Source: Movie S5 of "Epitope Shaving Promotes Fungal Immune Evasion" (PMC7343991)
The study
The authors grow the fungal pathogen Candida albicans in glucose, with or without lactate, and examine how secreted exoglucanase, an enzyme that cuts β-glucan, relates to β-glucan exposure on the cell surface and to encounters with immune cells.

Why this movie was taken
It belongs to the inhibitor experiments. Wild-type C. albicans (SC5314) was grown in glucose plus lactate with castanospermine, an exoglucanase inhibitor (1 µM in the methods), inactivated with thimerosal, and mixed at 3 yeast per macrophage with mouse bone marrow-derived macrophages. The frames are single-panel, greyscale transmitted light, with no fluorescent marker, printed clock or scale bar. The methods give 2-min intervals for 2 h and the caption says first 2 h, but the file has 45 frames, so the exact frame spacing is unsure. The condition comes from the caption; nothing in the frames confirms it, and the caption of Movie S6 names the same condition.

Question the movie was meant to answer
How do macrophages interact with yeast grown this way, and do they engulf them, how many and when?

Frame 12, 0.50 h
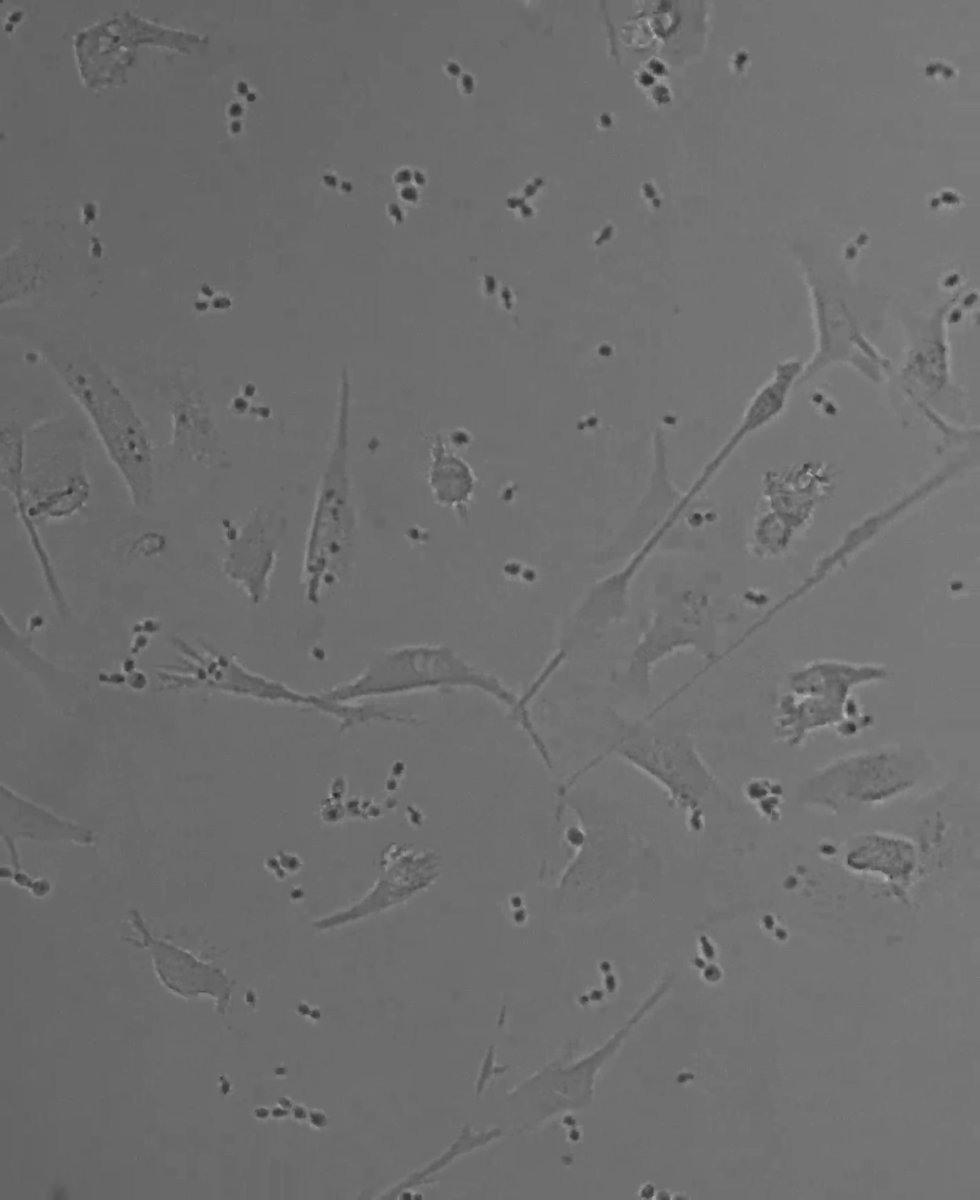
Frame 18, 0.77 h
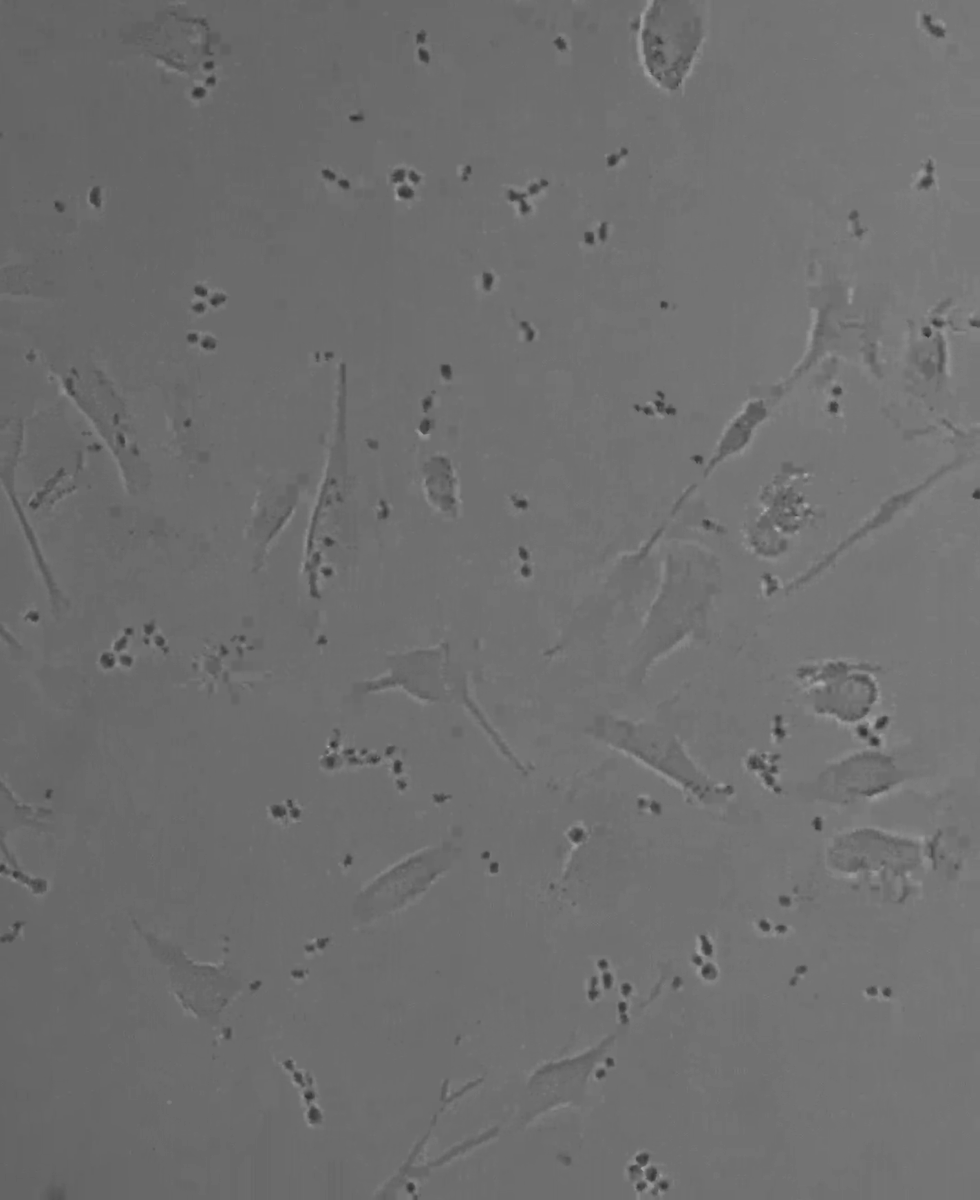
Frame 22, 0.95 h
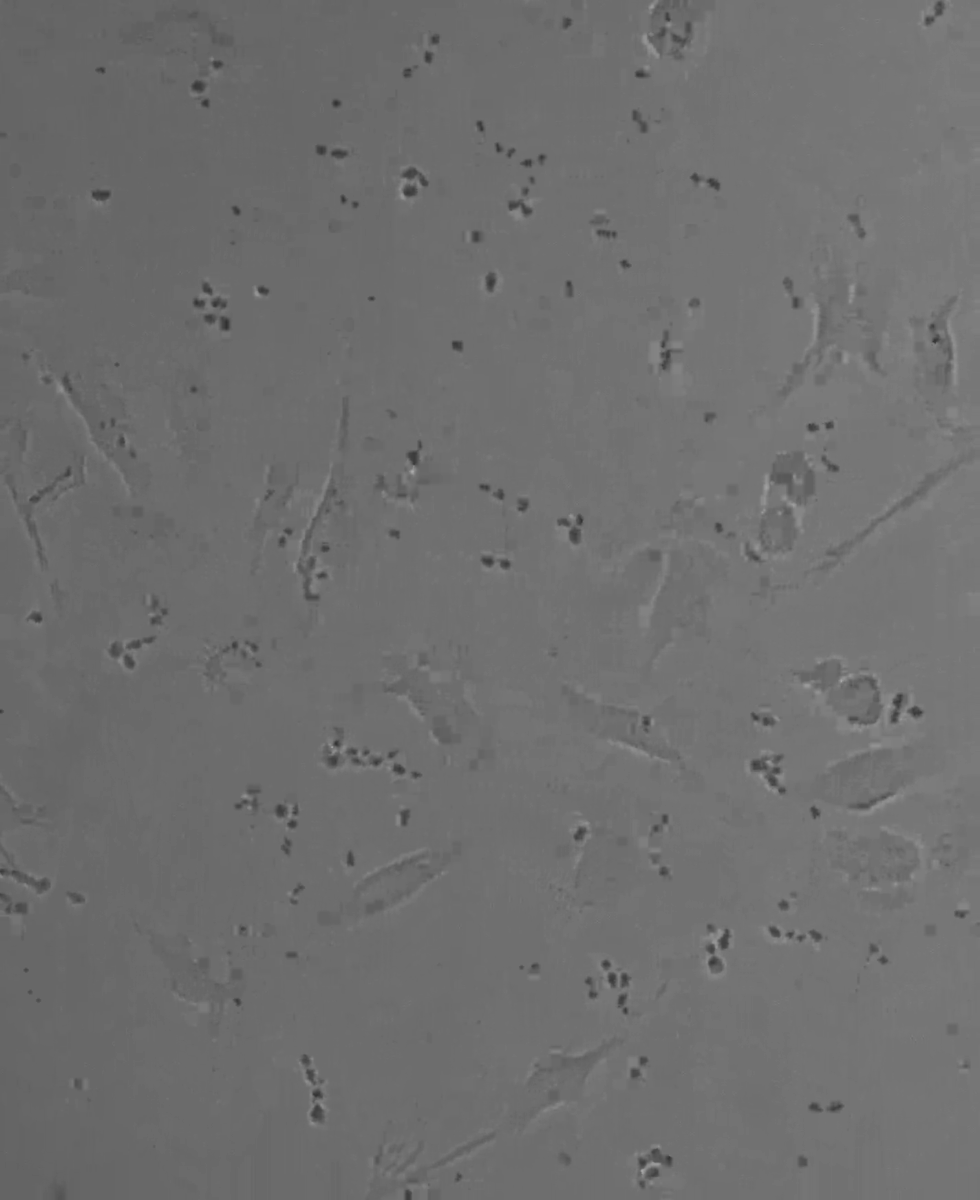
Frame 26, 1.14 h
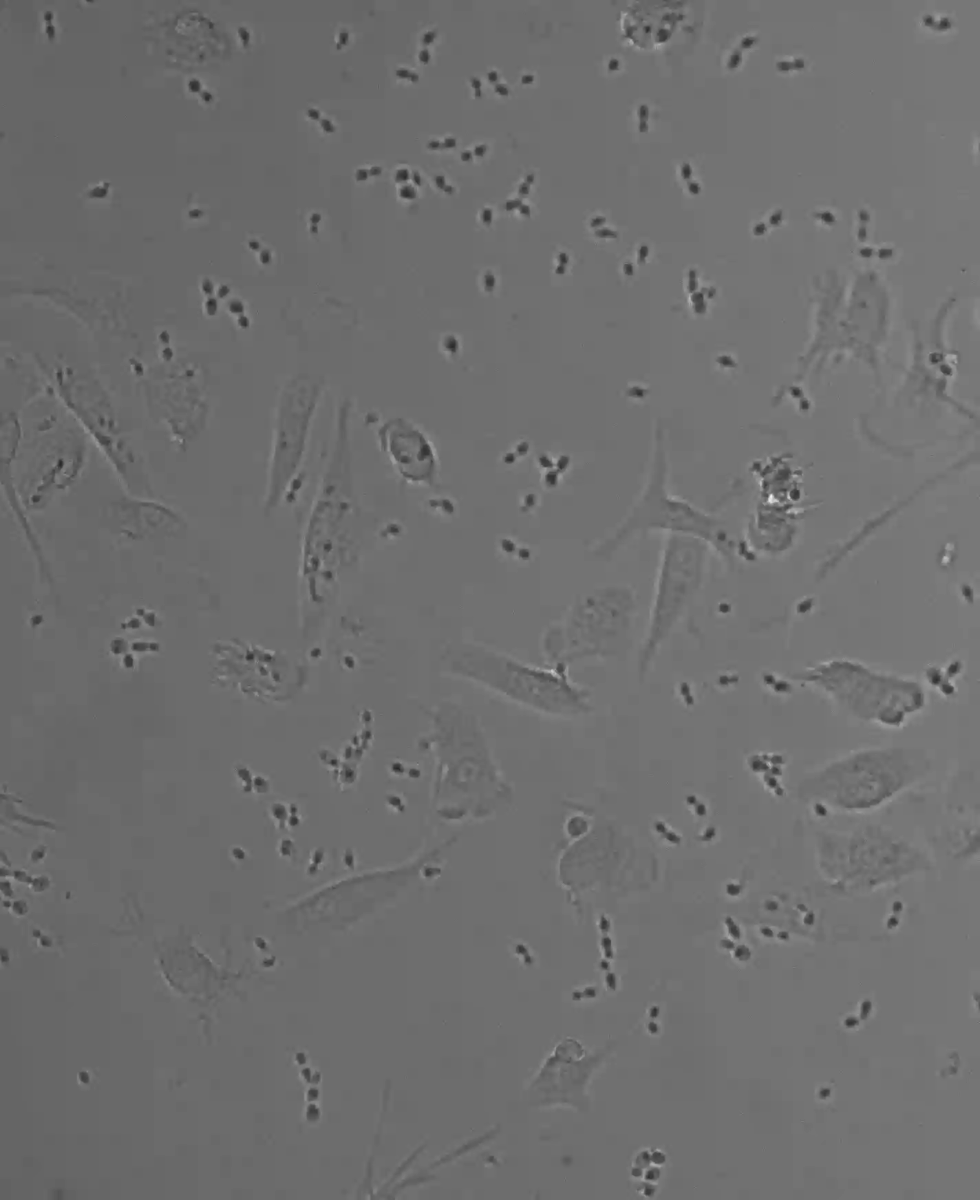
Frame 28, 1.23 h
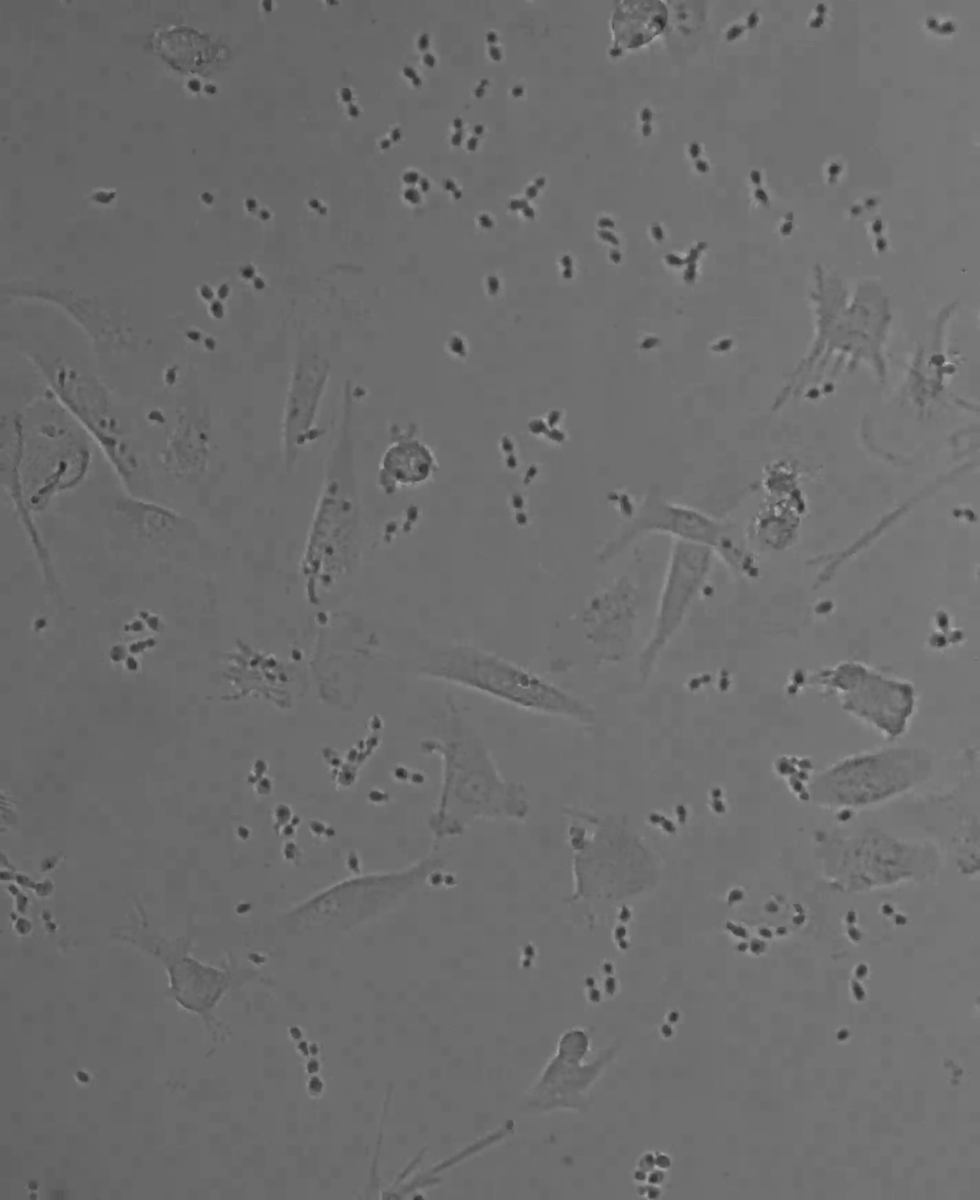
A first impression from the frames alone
Contact site on the macrophage may predict whether yeast are swallowed. Frames: yeast on narrow tips, elbows or fingers stay outside for long periods (star-shaped cell's elbow, club-ended fingers, branched cell's process, tip of the tapered cell). The clearest entries occur at a flank or blunt front. The tapered cell gives an internal comparison: its pair stays outside at the tip, is carried back to the body margin by 0.95 to 1.14 h, and is enclosed by 1.23 h. Known: thin protrusions can capture particles and draw them to the cell body. Inference: thin processes may lack the membrane or actin supply to close a cup, so delivery to the body could be rate-limiting. This would matter for comparing conditions by β-glucan exposure alone, because cell shape would also affect uptake.

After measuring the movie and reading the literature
Macrophage arms usually hold yeast, rarely swallow them
In one movie, yeast touching thin macrophage arms mostly stayed outside (1 of 7 contacts appeared to be swallowed there) while most contacts at the cell body entered (5 of 6), but the contacts were few, hand-picked and not scored blind, so it is not shown that the place of contact decides the outcome.

Do macrophages swallow yeast at their bodies and only hold them on their thin arms? The count leans that way, but the test that would show it could not be run. I scored contacts knowing the claim, clusters were not matched, and there is no membrane marker.

In the main movie 1 of 7 thin-site contacts appeared to enter directly, against 5 of 6 at the body (hand-calculated Fisher about 0.03). With the S1 and S6 events followed, it is 2 of 10 against 5 of 7 (about 0.06); without the doubtful S6 case, 1 of 9 against 5 of 7 (about 0.035). An earlier scoring of the main and companion events gave 0.10-0.12. Scoring choices therefore move the result across the usual threshold.

Thin-site contacts that stayed outside include a yeast by the star cell's elbow and yeast at the tips of two S1 cells. Body entries can be quick: the oval cell left a neighbouring cluster alone until f28, took it at f29-31, and took a flank yeast by f34-35.

Exceptions run both ways. A lone yeast touched the wedge cell's thin process at f6-7, had almost lost its bright rim by f8, and was some 76 px nearer the body by f10. Its core contrast fell too, so a focus change may contribute. In S6, yeast met a thin process at f4-5 and lay in a swelling of it by f10-12; a moving cell body is an alternative. Conversely, a yeast on the spindle cell's broad flank stayed within about 6 px from f18 to f45. It is visibly outside to f33; after that its rim signal weakens and the evidence is less direct. An S1 flank cluster also stayed outside.

The reader's key example, a pair carried from tip to flank of a tapered cell, is not secure: the entry at f27-28 is seen, but the journey falls in the most damaged frames.

What is seen is a lean in a small, selected set. What is untested is cause: site, clustering, and a cell's readiness to engulf vary together, and nothing here measures membrane or actin supply. The paper plots only yeast engulfed per macrophage (Figs 5A and 7A). Protrusions that catch, hold and draw in particles, and cup formation before retraction, are described in other cells. This is a further example of that known behaviour. A blind count of single yeast with an outside-only stain would decide whether site has its own effect.

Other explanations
1. Contact site itself changes the chance or speed of uptake (about 30%). For: 1/7 against 5/6 here; 2 of 2 S1 tips outside. Against: 1 narrow entry here and 1 probable in S6; 1 body non-entry here and 1 in S1; selected, non-blind sample. An absolute rule is unlikely, but a bias is not excluded.
2. Target size or clustering alone (about 10%). For: several narrow failures are chains or clusters (star chain, club cluster, S1 chain), the narrow success was single. Against: the oval cell took a whole cluster; the elbow yeast was single and failed.
3. Compression, focus and identity swaps make the whole pattern (about 5%). For: f19-25 blocks and f26 refresh. Against: the wedge and oval entries fall in readable frames. It is the likely reason the tapered-cell 'carry-back' cannot be read.
Not separable from 1: reverse causation, where a responding cell broadens and makes a front, as the oval cell does at f29-30.

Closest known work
Nearest opened: PMC6032007. Filopodia-like extensions capture beads and retract them to the surface before a cup forms; one bead stayed away on a stalk; one cup-like structure formed around a bead and was then retracted. Same: capture, holding, delivery, and cup before delivery. Differs: transfected RBL cells and beads. It cites Kress 2007 and Vonna 2007 on macrophage filopodia (not opened).
PMC7262594 (opened, passages): Drosophila macrophages use lamellipodial or filopodial phagocytosis, the latter drawing material into the cell. Same: protrusion uptake is a normal route. Differs: fly embryo, corpses; no tip-versus-body rates in the passages read.
PMC3305454, PMC9589029, PMC4238376 (abstracts only): video timing of fungal uptake by macrophages; the abstracts shown do not mention contact site.
Left as new: only examples in bone marrow macrophages with Candida; a tip-versus-body rate was not found in five searches, and is not established here.

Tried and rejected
Automatic inside/outside calls by halo: rejected, because the main-movie median halo drifts (8.5 at f3, 1.5 at f23, 8.8 at f26) and is worse in other movies; a visibly outside yeast read 1.0-2.5 at f18-25. Tapered-cell pair through f19-25: identity lost. Spindle tip pair after f30: track lost at f31-33 and not secure later. Comparison of conditions: too few fields, differing focus. Frame-to-frame shift is up to about 9 px, too small to create the entries.

